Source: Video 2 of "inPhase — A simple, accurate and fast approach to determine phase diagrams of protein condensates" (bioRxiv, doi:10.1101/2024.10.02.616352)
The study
The authors develop a microscopy method to measure phase diagrams of purified proteins, meaning the protein concentrations in the dilute and condensed phases at given temperature, salt and pH. They enclose protein solution in water-in-oil emulsion droplets on a temperature-controlled stage.

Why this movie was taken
It is one of four temperature-shift experiments at different salt and protein concentrations. No cells are filmed: the large disc is one emulsion droplet of buffer containing purified FUS::GFP (all FUS is GFP-tagged), here 4.8 µM protein, 150 mM KCl, pH 7.4. The sample is cooled from about 35°C to 10°C and then warmed back towards 35°C. Single panel, spinning-disc confocal, maximum projection of a z-stack (1 µm steps, 40x air objective). Colour shows GFP fluorescence intensity, apparently dark purple for low and yellow for high. Stacks were recorded every 10 s; time (mm:ss) is top left, running from 00:00 to 04:10, and temperature is top right. Scale bar 5 µm according to the supplement.

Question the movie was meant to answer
How does the distribution of FUS::GFP in the droplet respond to changing temperature, and how does its final state compare with its starting state?

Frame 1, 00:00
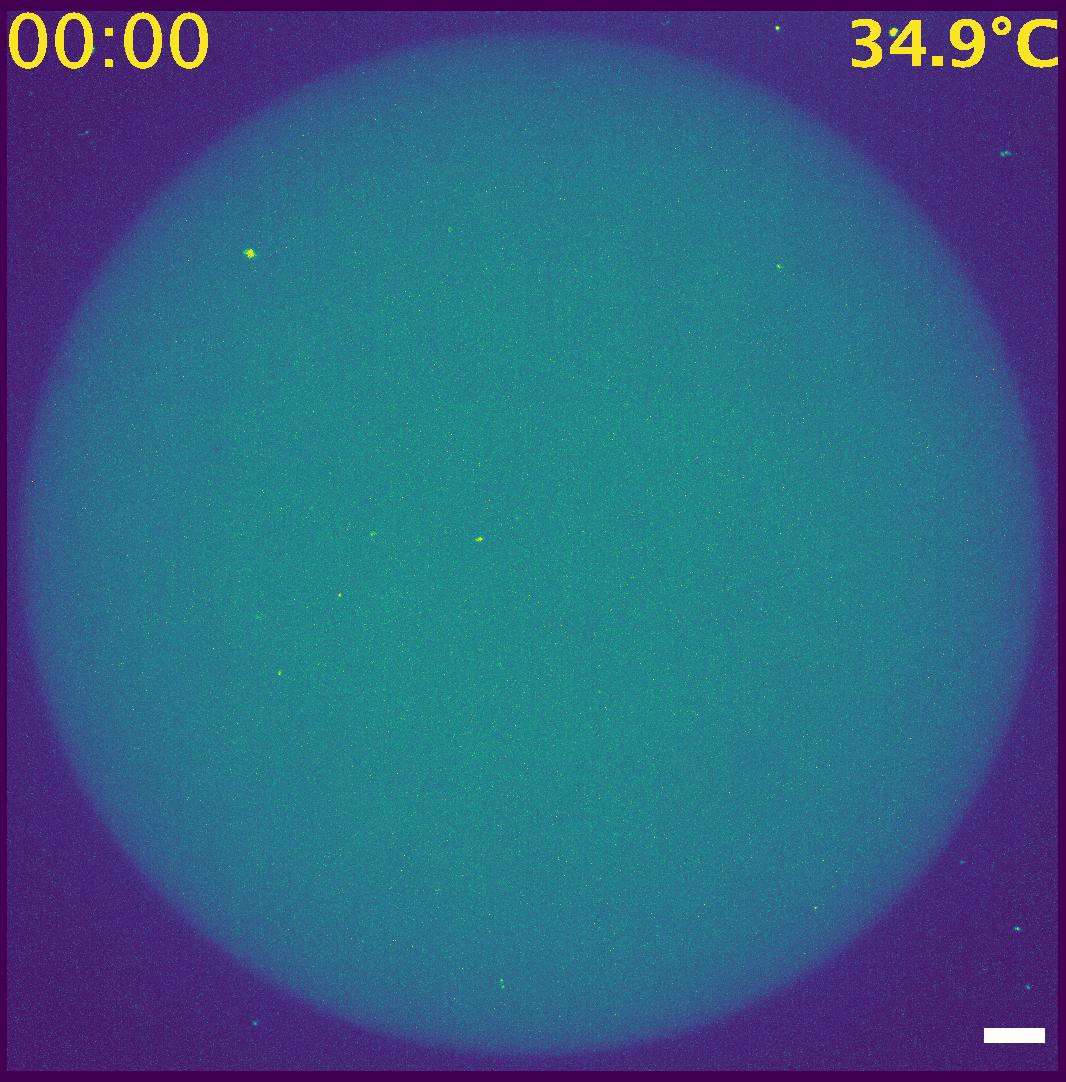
FUS is an RNA-binding protein whose tyrosine-rich, prion-like domain and arginine-rich regions make many weak, reversible contacts. In other work, these contacts let FUS condense into protein-rich liquid drops once its concentration exceeds a saturation value, which falls on cooling and generally rises as salt is added over this range. Here purified FUS::GFP is sealed in an aqueous droplet surrounded by oil, so the total amount of protein should stay fixed while temperature alone is changed. Because every FUS molecule carries GFP, fluorescence reports where the protein is. Cooling to 10°C and rewarming will test whether 4.8 µM FUS at 150 mM KCl crosses its phase boundary, and whether it returns.

At 34.9°C the protein is essentially in one mixed phase: thermal motion and mixing entropy outweigh the attractions, and FUS::GFP fills the droplet with a nearly even signal. The gentle fall toward the rim probably reflects the thinner droplet edge, not depletion of protein. A few bright specks are already present. They may be small FUS assemblies that resist heat, but similar specks lie outside in the oil, so contaminants are equally plausible; whether they change with temperature will help to tell.

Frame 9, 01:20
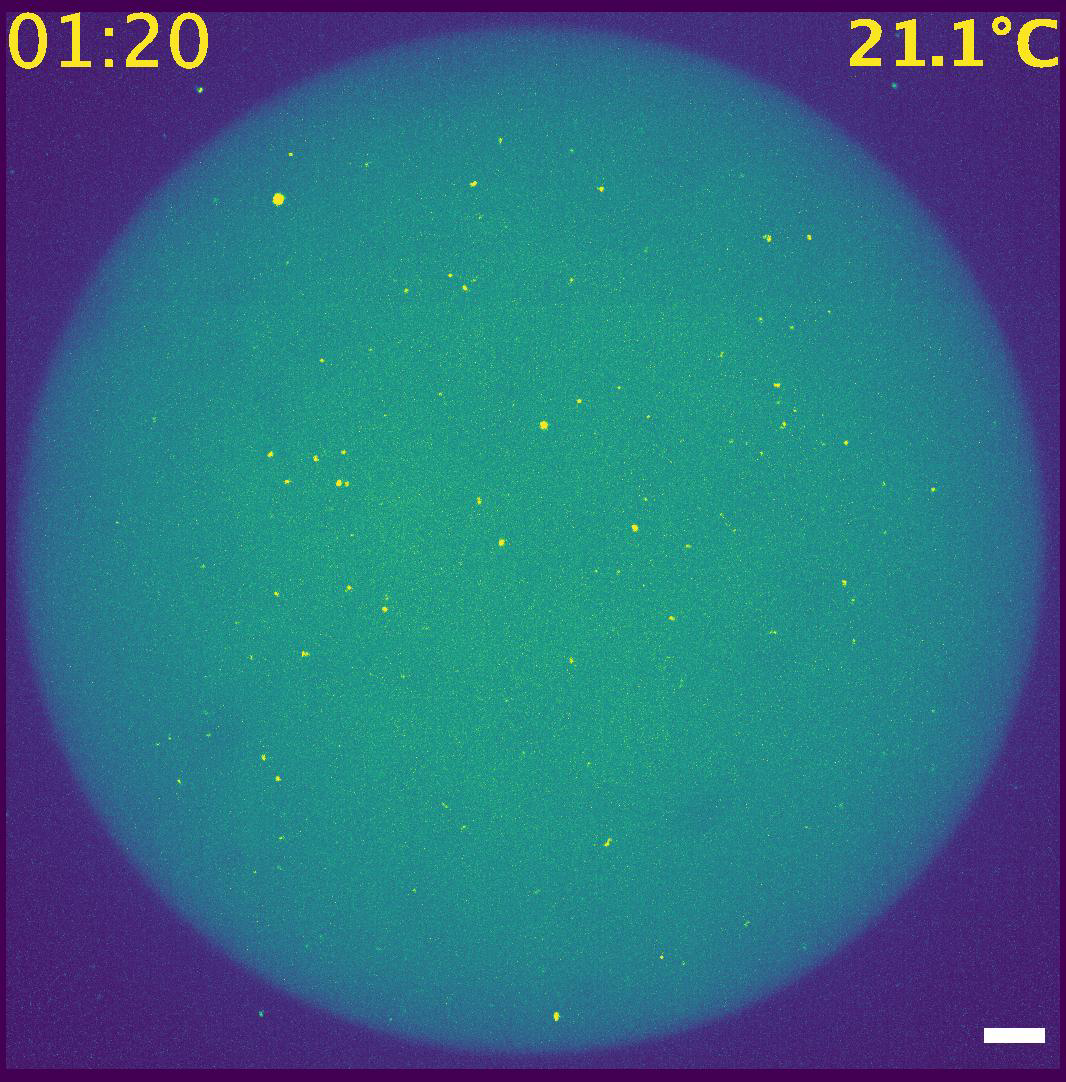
Cooling is strengthening the weak FUS contacts, and some protein begins to gather into small, dense assemblies. The droplet holds about a dozen specks down to 30.4°C, roughly 35 by 24.6°C and about 90 by 21.1°C. This need not mean that the bulk solution has crossed its phase boundary: in other work FUS also forms clusters in solutions too dilute to phase separate (PMC11116469), and particles can collect protein early. The boundary could equally have been passed already, with most nuclei still waiting to form.

The brightest early speck widens from about 0.75 to 1.05 µm, so at least that one was probably a FUS assembly or a particle that FUS condenses onto, rather than inert debris. Specks in the oil do not multiply, which ties the response to the protein solution.

The diffuse signal climbs steadily by about a fifth, although condensation can only deplete the dilute phase. Total protein is fixed, so GFP probably fluoresces more strongly in the cold; a companion droplet at 200 mM KCl brightens in the same way while almost free of specks. The rise shows no flattening, so nearly all FUS remains dissolved.

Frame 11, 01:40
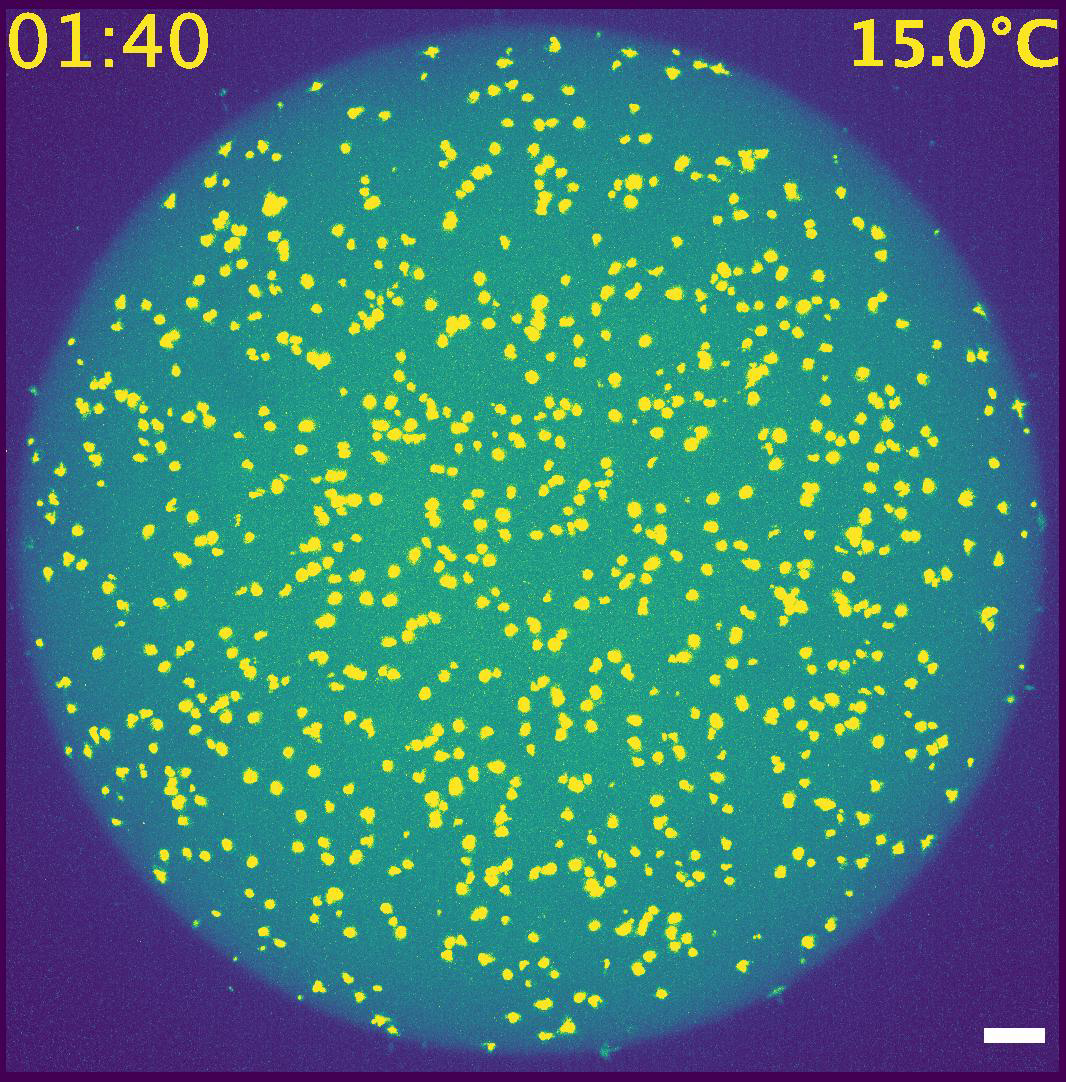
The FUS::GFP solution now condenses en masse: attraction between the molecules outweighs mixing entropy strongly enough for nuclei to form throughout the droplet. By 17.6°C the small assemblies had nearly tripled, to about 250; ten seconds later, at 15.0°C, there are about 700, most about 1 µm across, reaching out to the rim. Their fairly even size suggests that many nucleated almost together and then grew by capturing dissolved FUS. They lie only a few micrometres apart, a distance that proteins probably diffuse in about a second, so such rapid growth is plausible. Touching outlines may be fusing drops or drops at different depths overlapping in the projection.

The sparse assemblies seen earlier probably formed on pre-existing clusters or particles, whereas bulk condensation becomes obvious between 17.6 and 15°C. Nucleation lag means the equilibrium boundary could still be warmer.

The signal between the assemblies, which had risen with every step of cooling, now slips by about 2%. It falls about 6% short of what its earlier rise with cooling predicts, so the dilute phase has just begun to lose protein, and most FUS is still dissolved.

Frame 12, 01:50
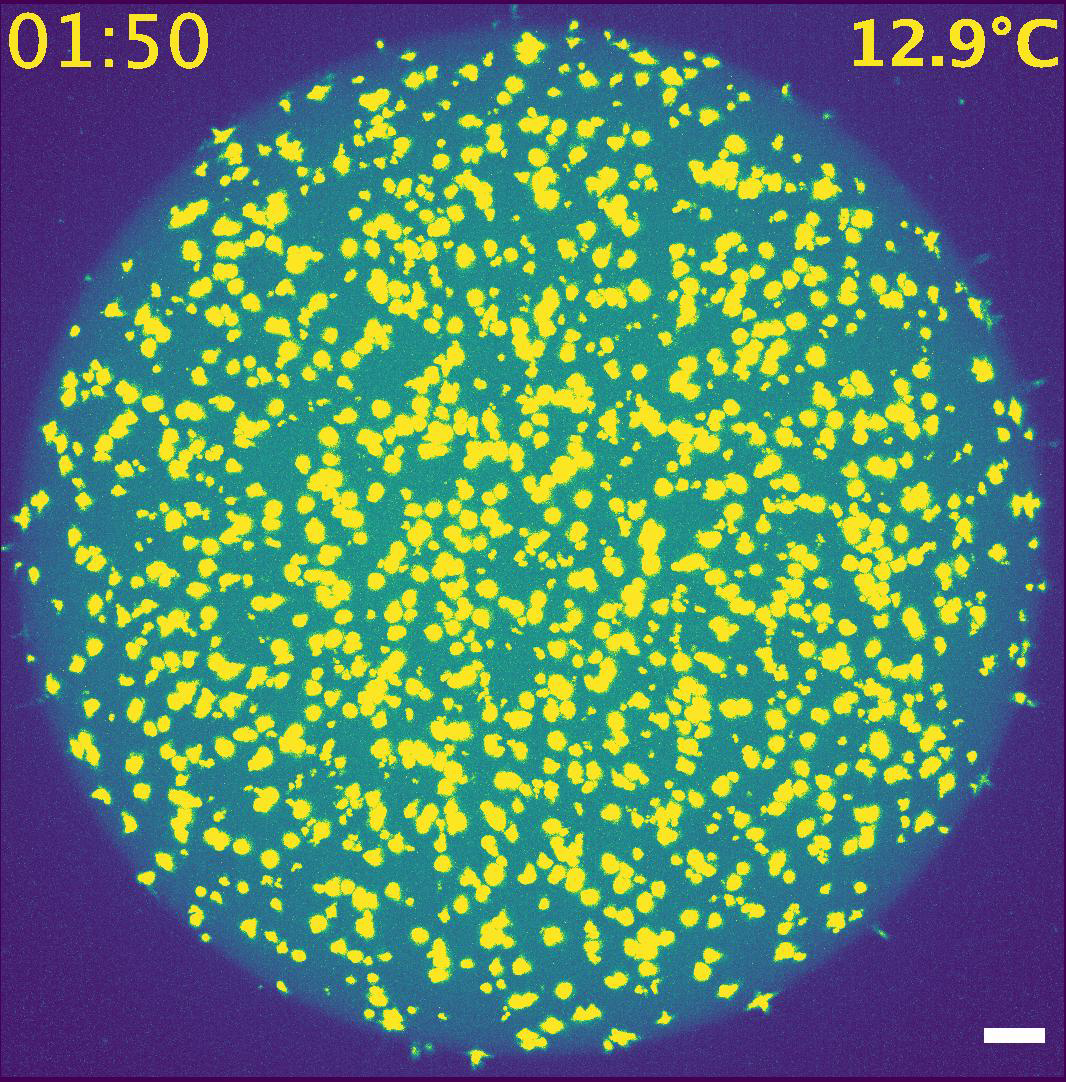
Condensation is now drawing FUS::GFP out of solution quickly. Between 15.0 and 12.9°C, the protein between the assemblies dims by about a tenth, while the assemblies become more numerous and most widen from about 1 to 1.4 µm. Cooling should brighten GFP, so this dimming argues for real depletion, as expected when a fixed pool of FUS is partitioned into dense drops and the saturation concentration keeps falling. The width gain would mean roughly a two- to threefold larger volume per drop, although display saturation makes sizes unreliable.

Small assemblies lie among the large ones, so nucleation probably continues alongside growth, because each degree of cooling renews supersaturation. Some small fragments could instead be drops moving while the stack was recorded.

More assemblies are now paired, elongated or lobed. Coalescence of liquid drops probably contributes, but crowding and overlap at different depths could look the same, and no single merger can be followed across this ten-second step.

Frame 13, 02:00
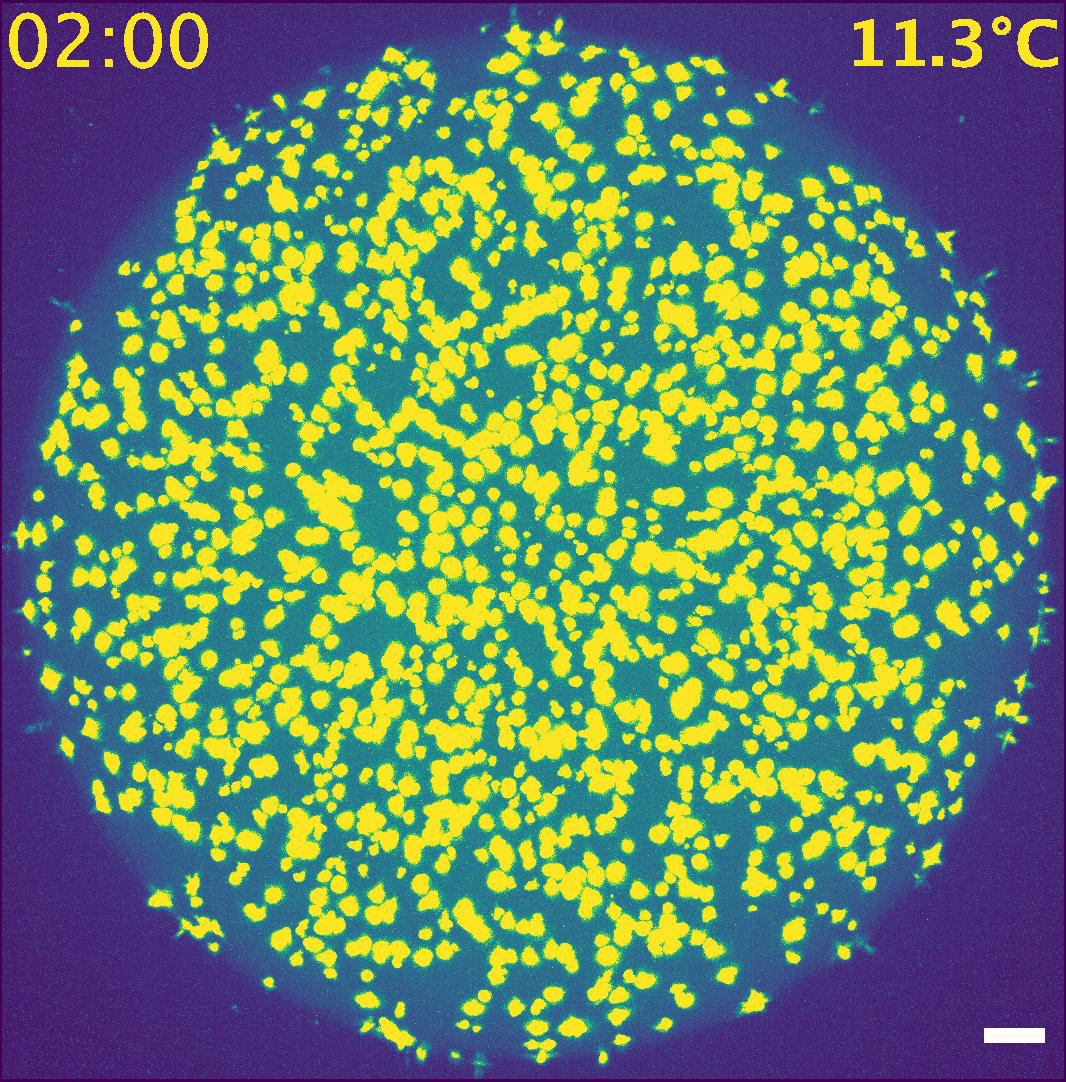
FUS::GFP keeps moving from the dilute into the condensed phase as cooling to 11.3°C lowers its solubility further. The protein between the assemblies dims again, while the assemblies cover more of the droplet and many widen modestly, now often about 1.5–2 µm. This supports the earlier inference of real depletion, although dissolved FUS clearly remains.

The tiny assemblies common ten seconds ago are fewer, so growth now seems to outpace nucleation: existing drops probably capture incoming protein and hold down supersaturation. The smallest ones may have grown or merged. The earlier suggestion of continuing nucleation therefore gains little support here.

The drops' arrangement has changed almost completely. Free Brownian motion could move a drop this size by roughly 3 µm in ten seconds, comparable to their spacing, and flow may add to it. Such mobility favours collisions, and some larger, smooth oval bodies fit coalescence. Chains and clusters could still be overlapping depths, and no merger is directly resolved.

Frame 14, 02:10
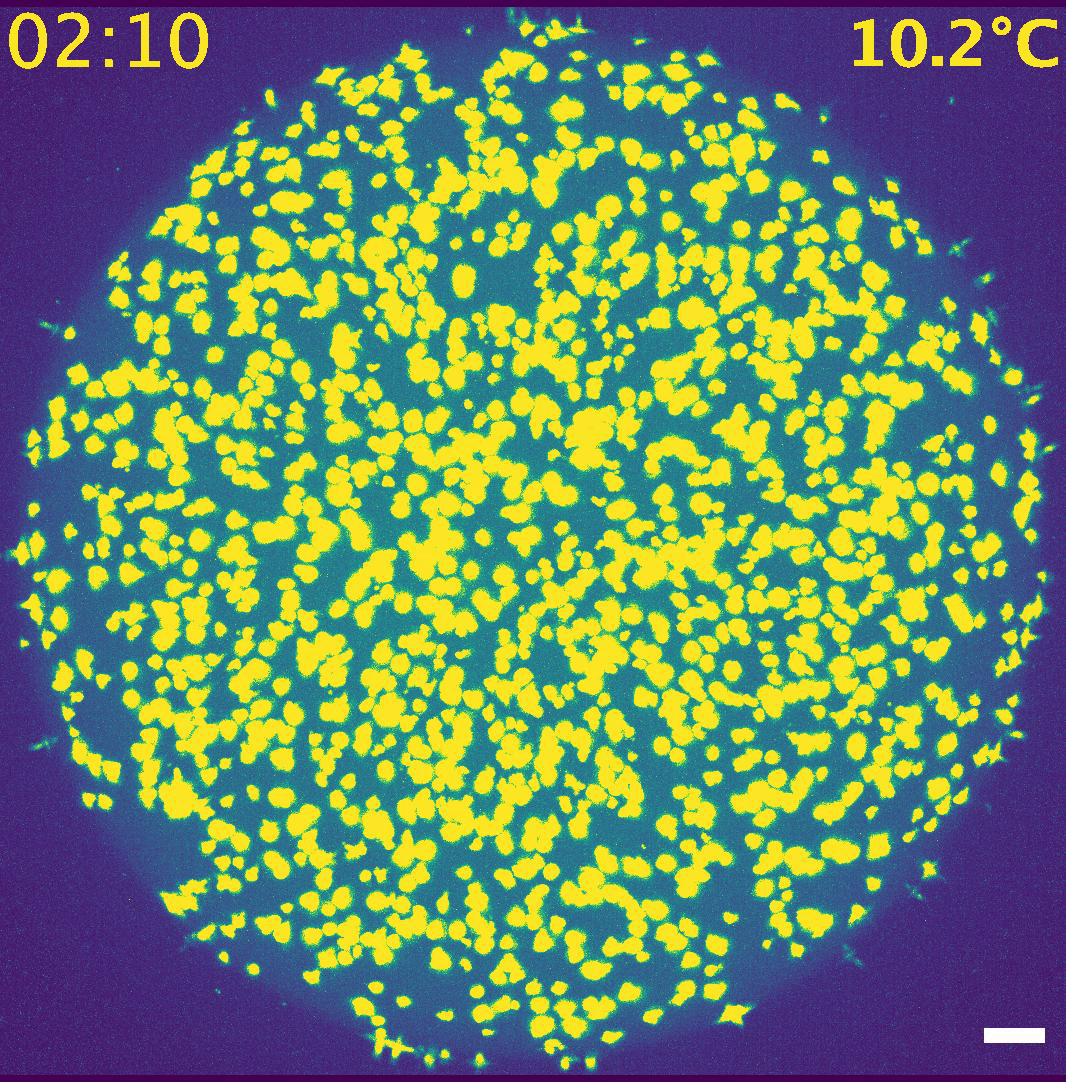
The FUS::GFP mixture is nearing its cold, two-phase state, and condensation is slowing as cooling itself slows: temperature falls by only 1.1°C, to 10.2°C. The dilute phase dims slightly again, so a little more FUS probably enters the drops, but most drops remain about 1.5–2 µm wide and no new wave of small ones appears. With supersaturation rising more slowly, existing drops can probably absorb the excess without further nucleation. Dissolved FUS persists between them, as expected at coexistence.

The drops continue to rearrange, and broad, lobed clusters look somewhat more common. In other work, fresh FUS drops of this size usually fuse and round up within seconds, so many of these clusters are probably drops overlapping at different depths, although sticking or slow fusion could contribute. Coalescence probably coarsens the population, but there is no obvious drop in number to prove it. If contacts remain reversible, rewarming should dissolve the clusters along with isolated drops.

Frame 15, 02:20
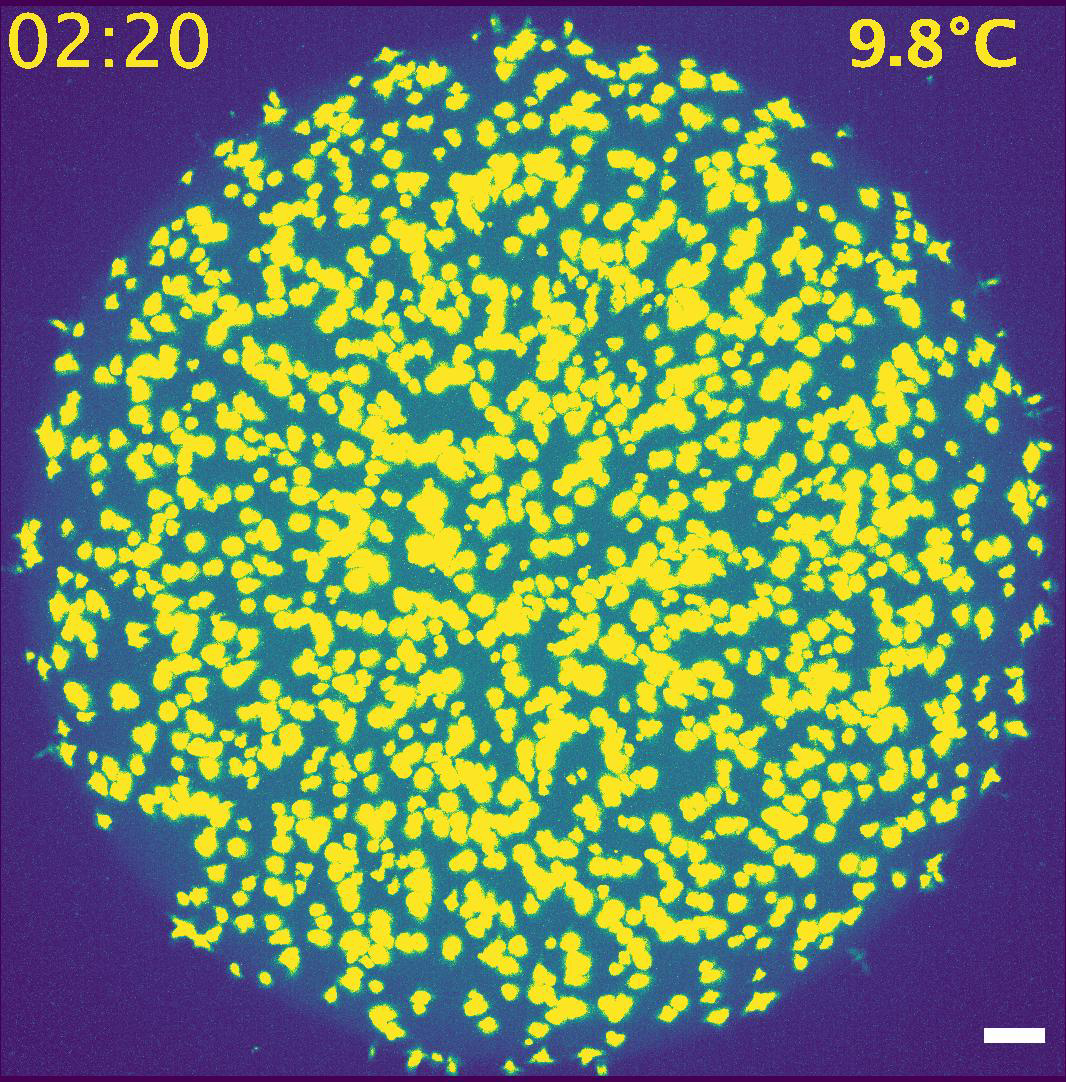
The FUS::GFP system has nearly reached its cold two-phase state: with only 0.4°C of further cooling, solubility hardly changes, so little protein needs to leave solution. The dilute phase between the drops dims by only about 3%, less than half the previous step, most drops remain about 1.5–2 µm wide, and no new crop of small ones appears. A last trickle of protein is probably still entering the drops, which supports the earlier view that condensation was slowing with the cooling itself.

At a steady temperature, the concentrations of the two phases should settle while the drop population can still coarsen by fusion. Single drops have moved too far to follow, so they remain mobile in a fluid dilute phase, but crowded and emptier regions partly persist: a broad cluster near the middle lies close to where one lay ten seconds ago. Collisions, slow fusion or sticking could hold such groups together, though drops that simply have not had time to disperse would look the same; dense drops are probably also sinking, which the projection hides. Rewarming will test whether the clusters dissolve.

